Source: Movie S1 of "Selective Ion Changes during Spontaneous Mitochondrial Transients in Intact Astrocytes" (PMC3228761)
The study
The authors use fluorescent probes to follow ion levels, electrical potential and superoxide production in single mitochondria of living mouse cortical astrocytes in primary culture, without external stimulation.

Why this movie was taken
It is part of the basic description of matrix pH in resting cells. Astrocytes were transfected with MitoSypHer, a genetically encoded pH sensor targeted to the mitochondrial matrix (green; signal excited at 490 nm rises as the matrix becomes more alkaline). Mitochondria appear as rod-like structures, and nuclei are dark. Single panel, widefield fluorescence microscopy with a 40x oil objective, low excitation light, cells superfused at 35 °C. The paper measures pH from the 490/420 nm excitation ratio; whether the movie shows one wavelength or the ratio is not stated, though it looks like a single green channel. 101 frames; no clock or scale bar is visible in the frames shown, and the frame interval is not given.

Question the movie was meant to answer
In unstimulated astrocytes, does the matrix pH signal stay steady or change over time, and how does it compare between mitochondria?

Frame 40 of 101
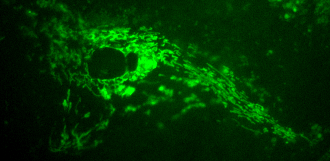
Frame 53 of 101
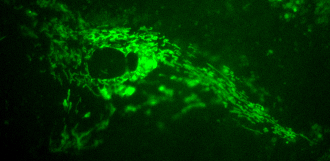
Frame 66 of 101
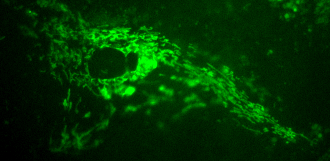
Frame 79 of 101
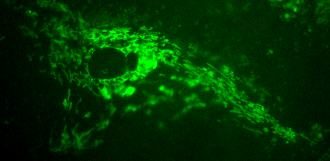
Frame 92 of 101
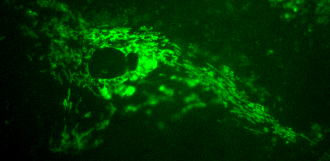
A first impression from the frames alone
Long, two-step alkaline plateau, unlike the brief flashes elsewhere. Seen/measured in notes: MitoSypHer signal rises at about frames 49-52, stays high, steps up again at frames 71-74, passes half-way down near frame 86 and ends close to its earlier level. Other completed events fall half-way in about 5-20 frames. The second step comes without a focus step and the return happens in place, so at least part is probably a matrix pH change. Inference: either a second flash sits on a sustained state, or several organelles switch in turn and sum to a plateau. A plateau would mean that proton re-entry or the trigger is held for much longer at the tip, for example by local calcium or ATP demand. The first step overlaps the focus shift at frames 50-51, which is the main weakness.

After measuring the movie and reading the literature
Mitochondria at process tip stay alkaline unusually long
In one resting astrocyte, a small patch of mitochondria near the end of a long process brightened as if its interior had turned alkaline, stayed bright about 2.5 times longer than the median flash in the same cell, rose one more step, and then returned to near its earlier level.

First, what fails or is missing. There is no 420 nm image, z-stack, voltage or calcium signal, so pH is inferred and the trigger is untested. My model-fit argument for a held state did not survive its control: five ordinary flashes fit a single kernel no better, in proportion, than the tip fits two, and four staggered ordinary flashes (RMS 1.43) fit about as well as one held flash plus another (1.34). The finding is one event in one patch of one cell.

What is seen is solid. The mitochondrial matrix brightens in MitoSypHer when it turns alkaline. Near the end of the long process the signal rises from 106 to 127 grey levels around frames 48-52, stays nearly flat to frame 69, climbs to about 134 at frames 72-74, and falls to 108 by frames 88-97. Half-width is 33 frames against a median of 13 in 28 completed entries; 5 exceed 20, and one other, at (73,211), is as long but weaker and dips between peaks. So the tip lies in the long tail rather than in a class of its own.

The focus step at frames 50-51 overlaps about half of step 1 but does not explain it. The rise starts at frame 48; 1,713 other process pixels change by at most 8.6% against 26% at the tip; and integrated light increases out to 14 px, as in a clear flash elsewhere. The tip is not saturated. A real pH-type transient is about 90% likely.

One unit or several? The second step and a new rise at frames 99-101 share the plateau's footprint (r 0.84 and 0.83), within noise of identical though step 2 is near the limit; the flash just upstream at frame 16 does not (r 0.04). Against a single unit, the distal edge fades while the core holds, and staggered flashes fit. I now call this even. A sustained local calcium or ATP trigger is speculation; the paper saw no matrix calcium change during transients.

The paper cites this movie for spontaneous transients and plots durations to 200 s. Its supplements show flat-topped or double-humped traces without comment, but I found no held pH level with a step. The nearest work is repeated pH flashes in clustered axonal mitochondria, with muscle clusters that repeat with identical shape. What is left as new is only the flat, stepped shape, seen once: a new case of a known kind.

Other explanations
1. Several mitochondria firing in turn and summing. For: staggered ordinary flashes fit well (RMS 1.92 with three, 1.43 with four); widefield blur; differing edge kinetics. Against: similar footprints for both steps; needs evenly spaced onsets (about 48, 55, 61, 68). About 45%, equal to the single-unit reading.
2. Focus step at frames 50-51. For: overlaps step 1. Against: onset at frame 48, other process pixels at most +8.6%, net integrated gain, second step and return without a comparable focus step. About 5% for the whole event; it may add several percent to step 1.
3. Rods sliding into the patch. Against: none seen, no matching loss out to 14 px. About 5%.
4. Spread from the frame-16 event. Against: r = 0.04 and about 33 frames apart. Unlikely.
5. Saturation. Tip maximum 224. Excluded for the tip.
6. Non-pH change of probe signal. Cannot be excluded without 420 nm.

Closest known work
NEAREST: PMC4802380 (passages read), Sci Rep 2016: mito-SypHer and redox events in axons and synapses; single, double and multiple pH flashes in one mitochondrion, more often in dense clusters. Same: repeated pH events in a dense cluster in a cell process. Differs: neurons; no held pH level with a step on top in the passages read. Left as new: only the flat, stepped shape in one astrocyte patch.
PMC2946926 (passages read), PLoS One 2010: muscle mitochondrial clusters flash as one unit and repeat with identical shape. Differs: about 20 s superoxide-type flashes, no plateau found.
PMC3981180 (passages read), EMBO J 2013: SypHer flashes spread between contiguous mitochondria; a possible coupling mechanism.
PMC5331265 (passages read): mito-sypHer flashes of about 8.6 s; no plateau found.
PMC4506073 (passages read): short and regular flash classes by decay time.
PMC5020656 (passages read): exponential duration distribution, so a long event can be the tail of one population.
PMC8278022: searched for duration terms, no match.

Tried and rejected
Withdrawn: my claim that two ordinary flashes cannot make the trace. The a check fit (RMS 4.0) limited onset and decay choices; a wider search gives 3.12, and five ordinary flashes fit their own single kernel no better in proportion. Rejected as sole cause: focus shift, sliding, saturation. Set aside: (86,120) as an independent plateau, because it reaches 255. Not found: separate footprints for steps 1 and 2 (residual SD 1.61 against 1.4 quiet; r near the low end for identical footprints). SVD separated the upstream frame-16 event but did not resolve rods in the patch. "Unlike all others" dropped: 2 of 28 completed entries last 33 frames or more.

